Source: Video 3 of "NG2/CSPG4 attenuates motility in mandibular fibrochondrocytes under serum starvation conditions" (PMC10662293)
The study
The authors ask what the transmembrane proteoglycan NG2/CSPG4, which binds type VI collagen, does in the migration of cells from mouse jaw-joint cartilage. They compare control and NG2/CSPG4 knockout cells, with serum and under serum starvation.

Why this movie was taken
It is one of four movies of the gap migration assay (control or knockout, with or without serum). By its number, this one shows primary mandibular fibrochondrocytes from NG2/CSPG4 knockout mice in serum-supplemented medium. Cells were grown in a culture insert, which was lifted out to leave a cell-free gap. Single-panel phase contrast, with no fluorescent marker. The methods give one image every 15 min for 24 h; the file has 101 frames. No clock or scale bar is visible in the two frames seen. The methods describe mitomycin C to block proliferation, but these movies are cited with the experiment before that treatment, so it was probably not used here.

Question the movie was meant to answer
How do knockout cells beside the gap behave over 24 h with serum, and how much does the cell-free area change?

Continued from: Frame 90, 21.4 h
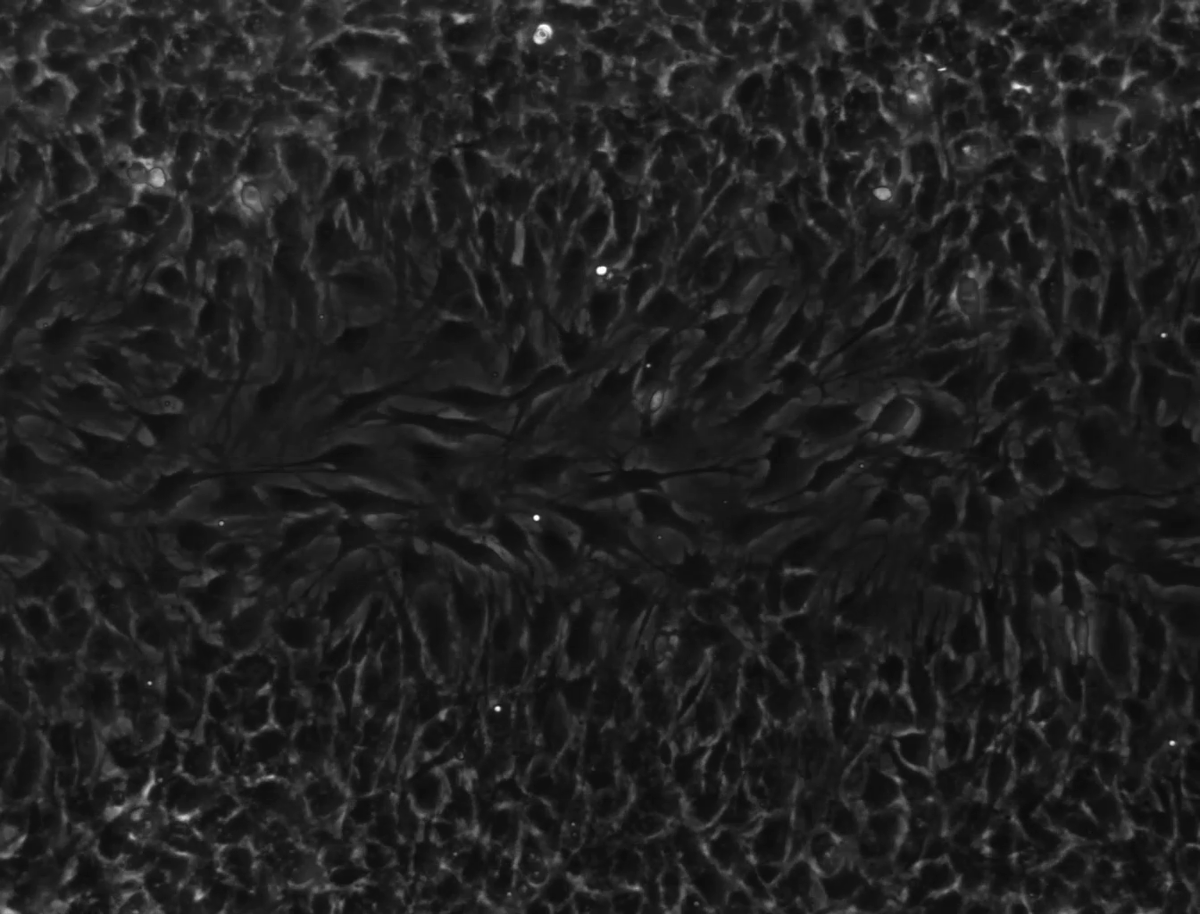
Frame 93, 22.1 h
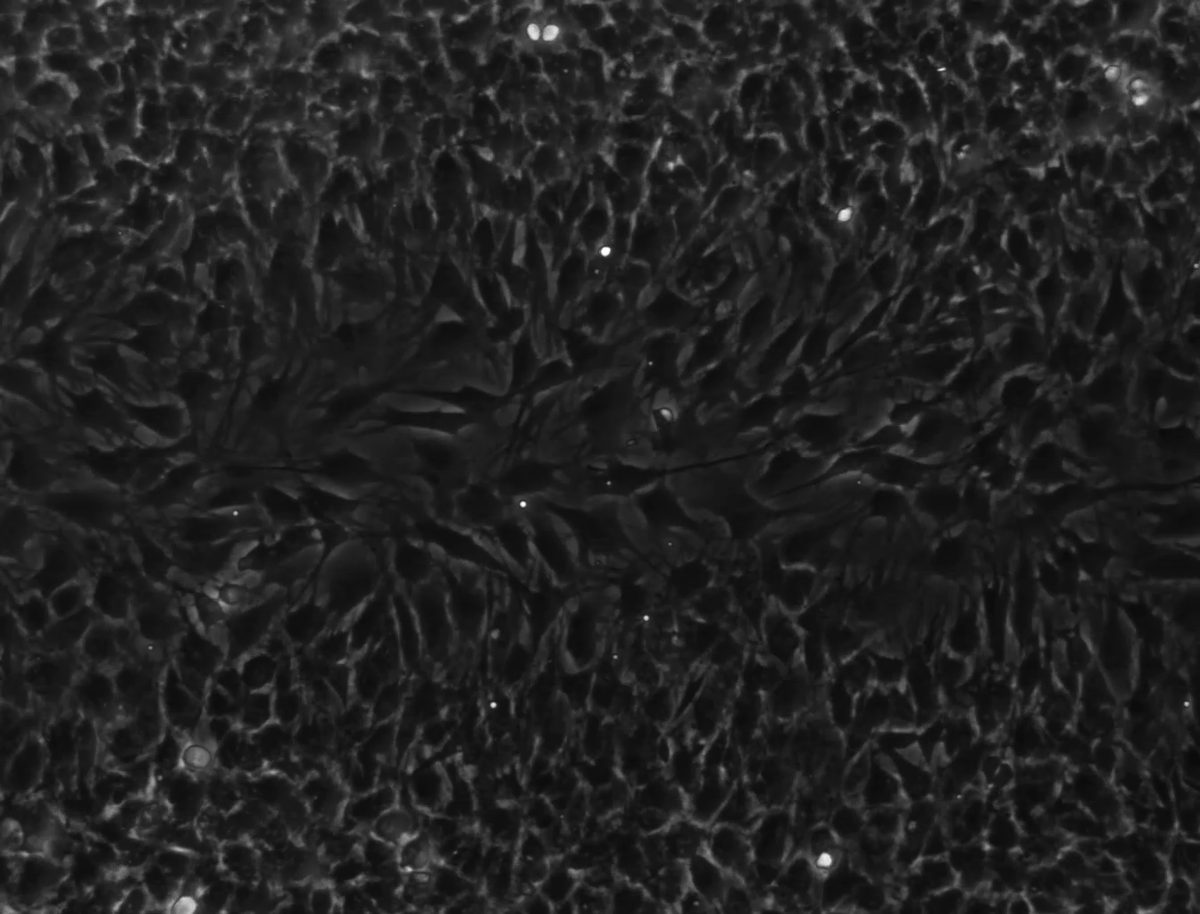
The presumed knockout cells keep the former gap covered, with division and local shape change again outweighing net travel. In the upper sheet, an elongated rounded cell looks like a pair by 21.6 h and blends back into the sheet by 21.8 h; another, near the sheet's far corner, is round at 21.8 h and a likely pair by 22.1 h. A large seam cell rounds most at 21.6 h and is flat by 22.1 h, though I cannot resolve its daughters. A cell newly rounded in the lower sheet is probably entering mitosis.

Just below the seam, a spread cell contracts between 21.6 and 22.1 h into lobed bodies with pale spaces around them. Division or death could explain this; either way, local withdrawal may briefly reopen substrate in the closed layer.

The uncertain two-lobed body at the top separates into two by 21.6 h but has not respread by 22.1 h, slower than most daughters here, so its fate stays open.

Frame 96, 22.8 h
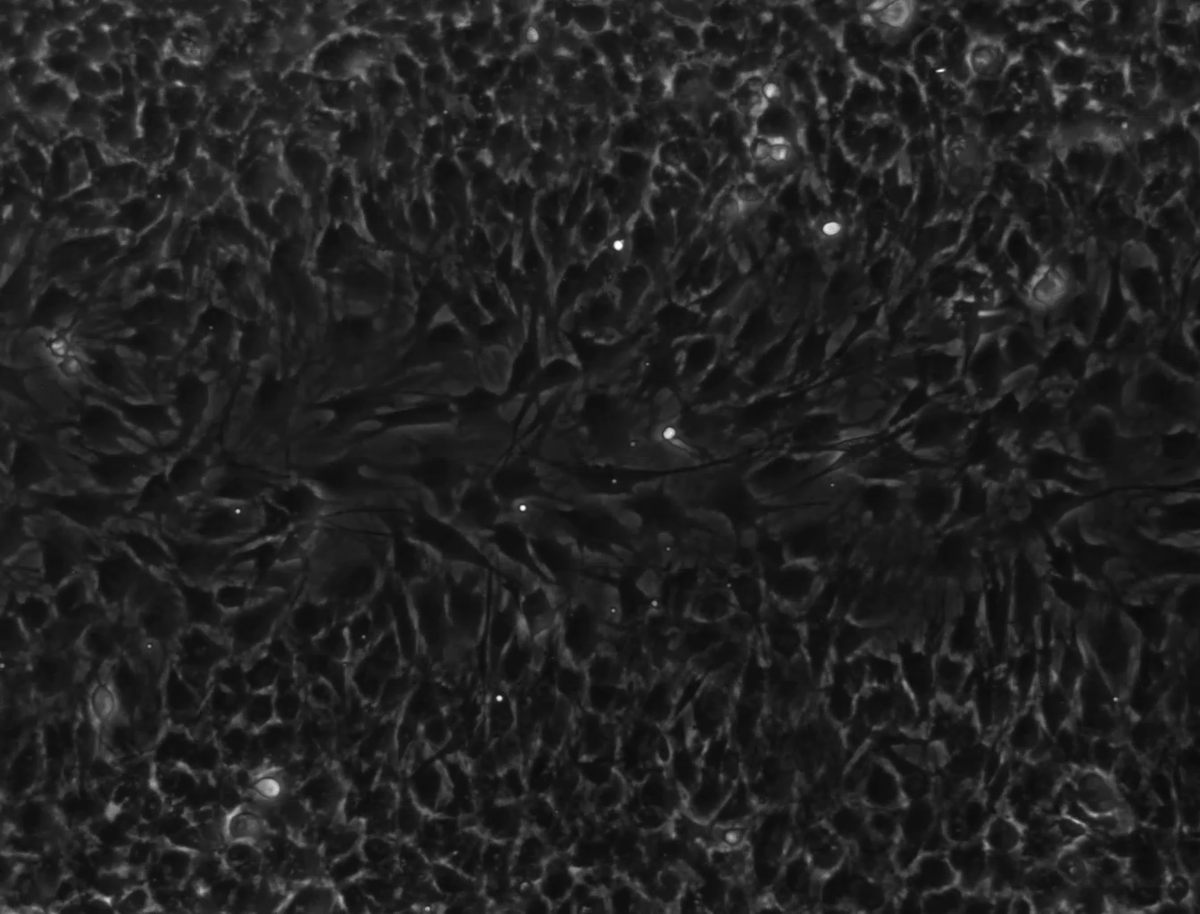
The presumed knockout cells keep the former gap covered, and the doubtful patch below the seam now looks sealed. The lobed bodies there lose their pale borders by 22.3 h and blend into flat neighbours by 22.6 h. This favours division with respreading daughters over death, and any bare substrate was covered again within about half an hour. The closed layer therefore still repairs small openings, although seam cells barely travel.

Division remains active in both sheets. The lower cell rounded at 22.1 h is a pair at 22.3 h and flat by 22.6 h, confirming mitosis; two others lower in that sheet follow similarly. By 22.8 h, more cells have rounded or look paired, and one near the seam has drawn into small lobes, so either division or blebbing is possible. Serum probably still sustains the cell cycle despite crowding.

The slow pair at the top instead dwindles one body at a time without clear respreading, which favours death. The small body above the seam also stays round.

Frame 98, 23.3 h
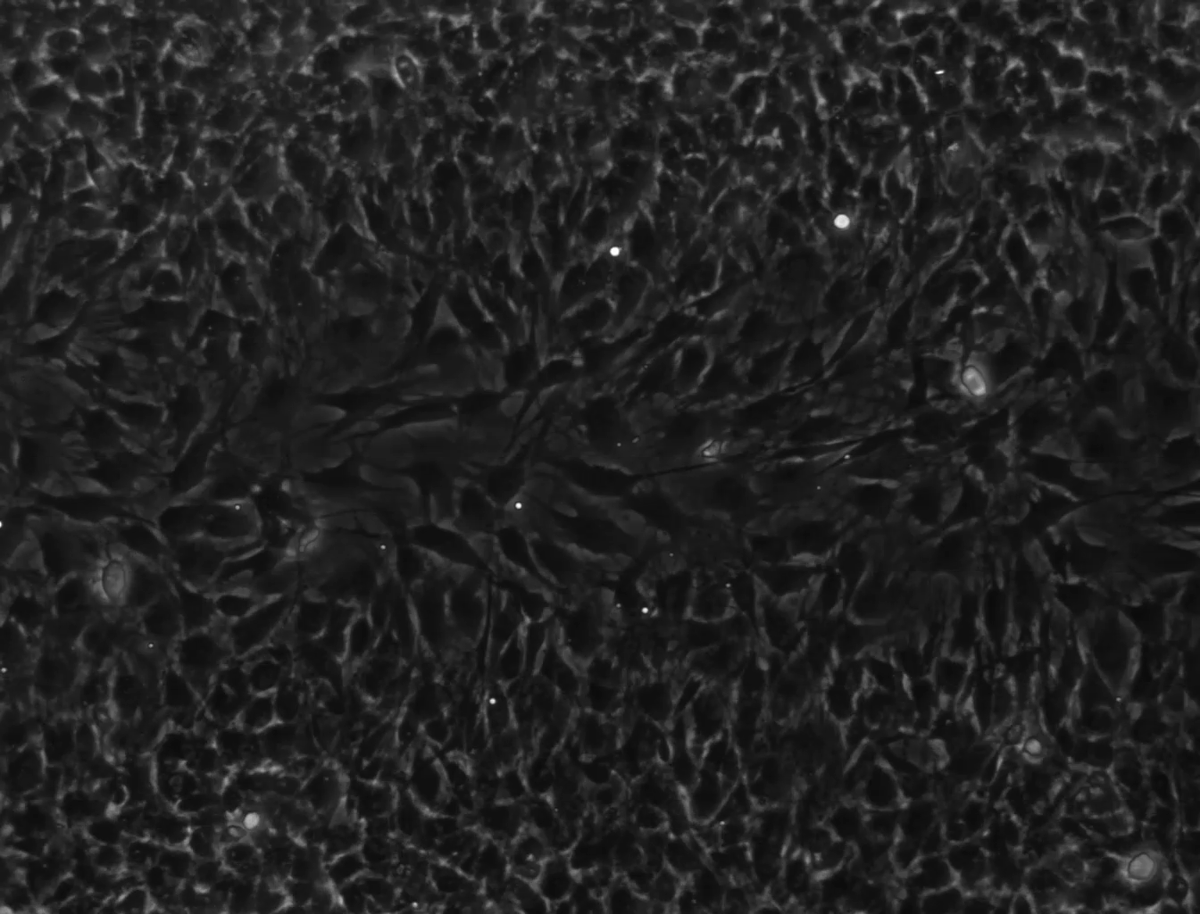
The presumed knockout cells keep the former gap covered, and the visible change is rapid turnover of dividing cells rather than net travel. The lobed cell beside the seam at 22.8 h flattens into its neighbours by 23.0 h, favouring division over blebbing. In the upper sheet, a clear pair respreads over the same period. In the lower sheet, an elongated rounded cell becomes two-lobed at 23.0 h and flat by 23.3 h, while another, round at 23.0 h, looks like a pair by 23.3 h.

New cells round up in both sheets, including one near the seam that keeps a thin process, probably a retained adhesion. Crowding therefore has still not visibly halted the cell cycle with serum present. Seam cells largely hold their broad, aligned shapes.

One bright body on the seam dims, shifts along it and becomes faintly lobed, so respreading or death remain possible. Two refractile bodies in the upper sheet stay undivided, so they are more likely dying than in mitosis.

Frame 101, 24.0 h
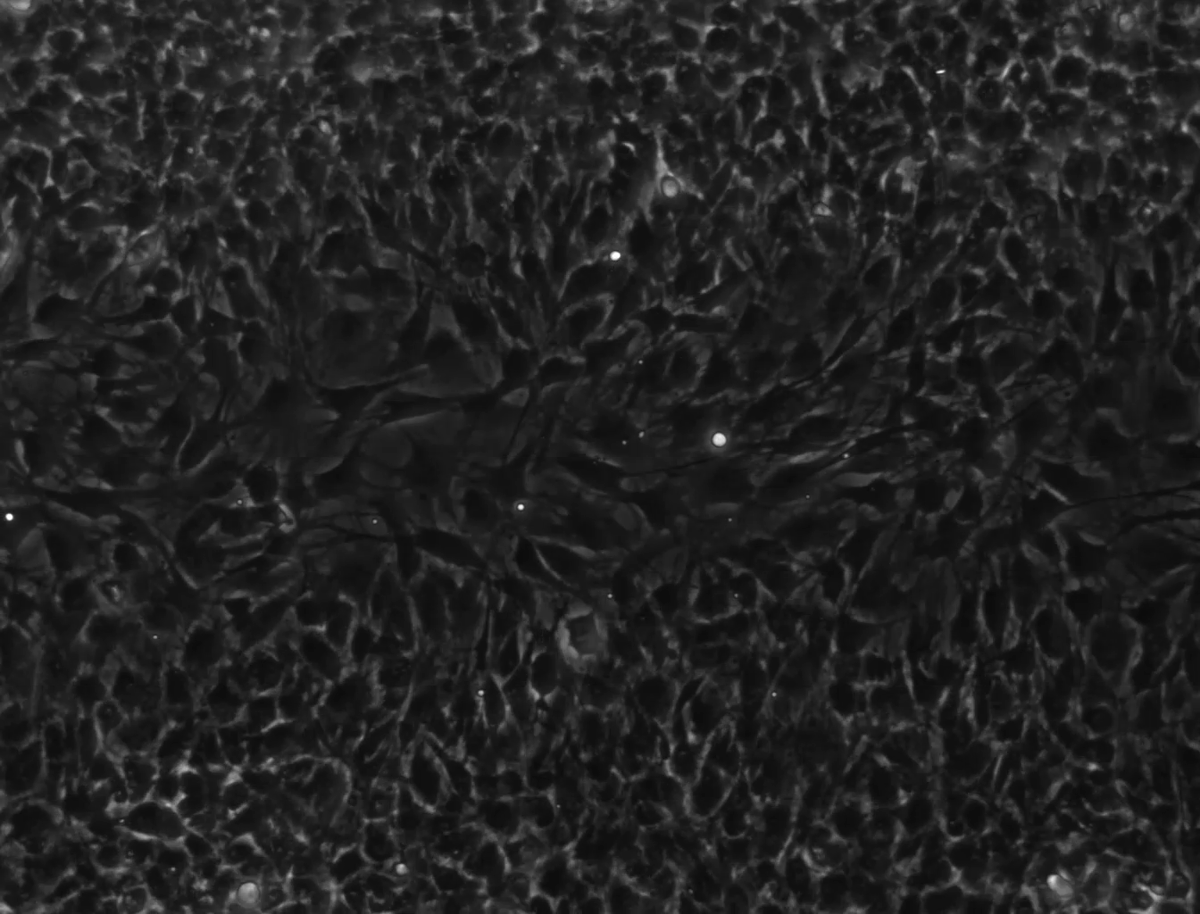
The presumed knockout cells end the 24 h with the former gap covered as far as phase contrast resolves, while division continues and net travel stays small. The cell with a retained process near the seam flattens by 23.8 h, probably after dividing. A lower-sheet cell is a pair at 23.5 h and flat by 23.8 h; an upper-sheet cell rounds, splits and respreads between 23.5 and 24.0 h. Another there has just rounded below a tapered process. A contracted cell with a pale rim below the seam could be entering mitosis or pulling back locally.

The uncertain seam body becomes round and bright again without respreading, favouring a dying or detached cell. One upper-sheet body I thought was dying elongates, then dims into small lobes, so late division is possible.

With serum, then, NG2/CSPG4 is not essential for closure, if the genotype is as presumed. Migration and spreading visibly carried the fronts, with an unmeasured contribution from proliferation; any effect on speed needs the control.

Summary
Fibrochondrocytes at a free edge close the gap by spreading, by protruding, gripping and pulling, and by dividing. At 0 h two packed sheets face bare substrate. By 3.1 h edge cells have spread and moved in, narrowing the gap by about an eighth, and by 6.2 h followers loosen and elongate behind them. From 7.7 h leaders extend long processes, bring their bodies up behind and later release their tails, probably through adhesion and myosin traction. Individual leaders re-steer, stall or round up to divide between 8.9 and 12.2 h, yet the fronts as a whole keep a steady pace until about 11.5 h and slow only modestly after that, so the advance is shared by many cells. Leaders begin bridging the gap at about 14 h. Cells then fill the remaining pockets with broad lamellae, which cuts the bare area by about two-thirds between 14.6 and 16.3 h. Only a doubtful patch remains at 18.7 h, and none is resolvable by 20.4 h. Afterwards cells rearrange locally and keep dividing to 24 h, with little net travel, probably because neighbours now surround them.

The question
This movie answers the question clearly for this one field, if it is the knockout with serum. The cells migrate into the gap from both sides, singly and as loose sheets, and divide from about 6 h on. Mean gap width falls to about 38% of its starting value at 10.1 h, about 18% at 13.2 h and a few per cent at 16.3 h, closing by about 7% of the starting width per hour from 3 to 11.5 h. The 20.4, 21.4 and 24.0 h frames show essentially complete closure, though thin slits could escape phase contrast. NG2/CSPG4 is therefore not essential for closure with serum. In the companion movie of control cells with serum, the fronts cover a similar absolute distance in the first 10 h, to within about a tenth if the magnification is the same; that gap starts wider and keeps small pockets at 24 h. One field each gives no sign of a large speed difference but cannot exclude a small one. In the companion knockout movie without serum, the gap is still about half its starting width at 24 h, so serum goes with much faster closure. Replicates, and mitomycin C to separate division from migration, are still needed.

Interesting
Several front cells divide roughly along their former long axis, one keeping a thin process at 13.2 h. Retained adhesions may orient the spindle, but feedback between spindle and cortex can also align it with the former cell axis without them [PMC7521479]; rounding temporarily costs ground. I am fairly confident of the alignment, but not of the cause. Imaging labelled chromosomes and membrane on micropatterned substrates, in both genotypes, would test it.

Leaders release their rears and steer unevenly: one stalls from 10.8 h until about 12.2 h, while another frees its tail within about half an hour at 13.2 h. In mouse fibroblasts that accumulate surface NG2, silencing it reverses an abnormal gain in directional persistence [PMC4600748], so altered adhesion turnover or steering here is possible, but normal variation explains it equally well; confidence is low. Compare tail lifetimes and path straightness with control cells, image paxillin, and re-express NG2/CSPG4.

Seam cells stay broader and mostly aligned along the former gap at 24.0 h, while many followers point toward it. Closure may leave lasting differences in crowding, matrix or tension. The pattern is clear; the cause is a guess. Longer imaging, density maps, type VI collagen staining and traction microscopy would test it.

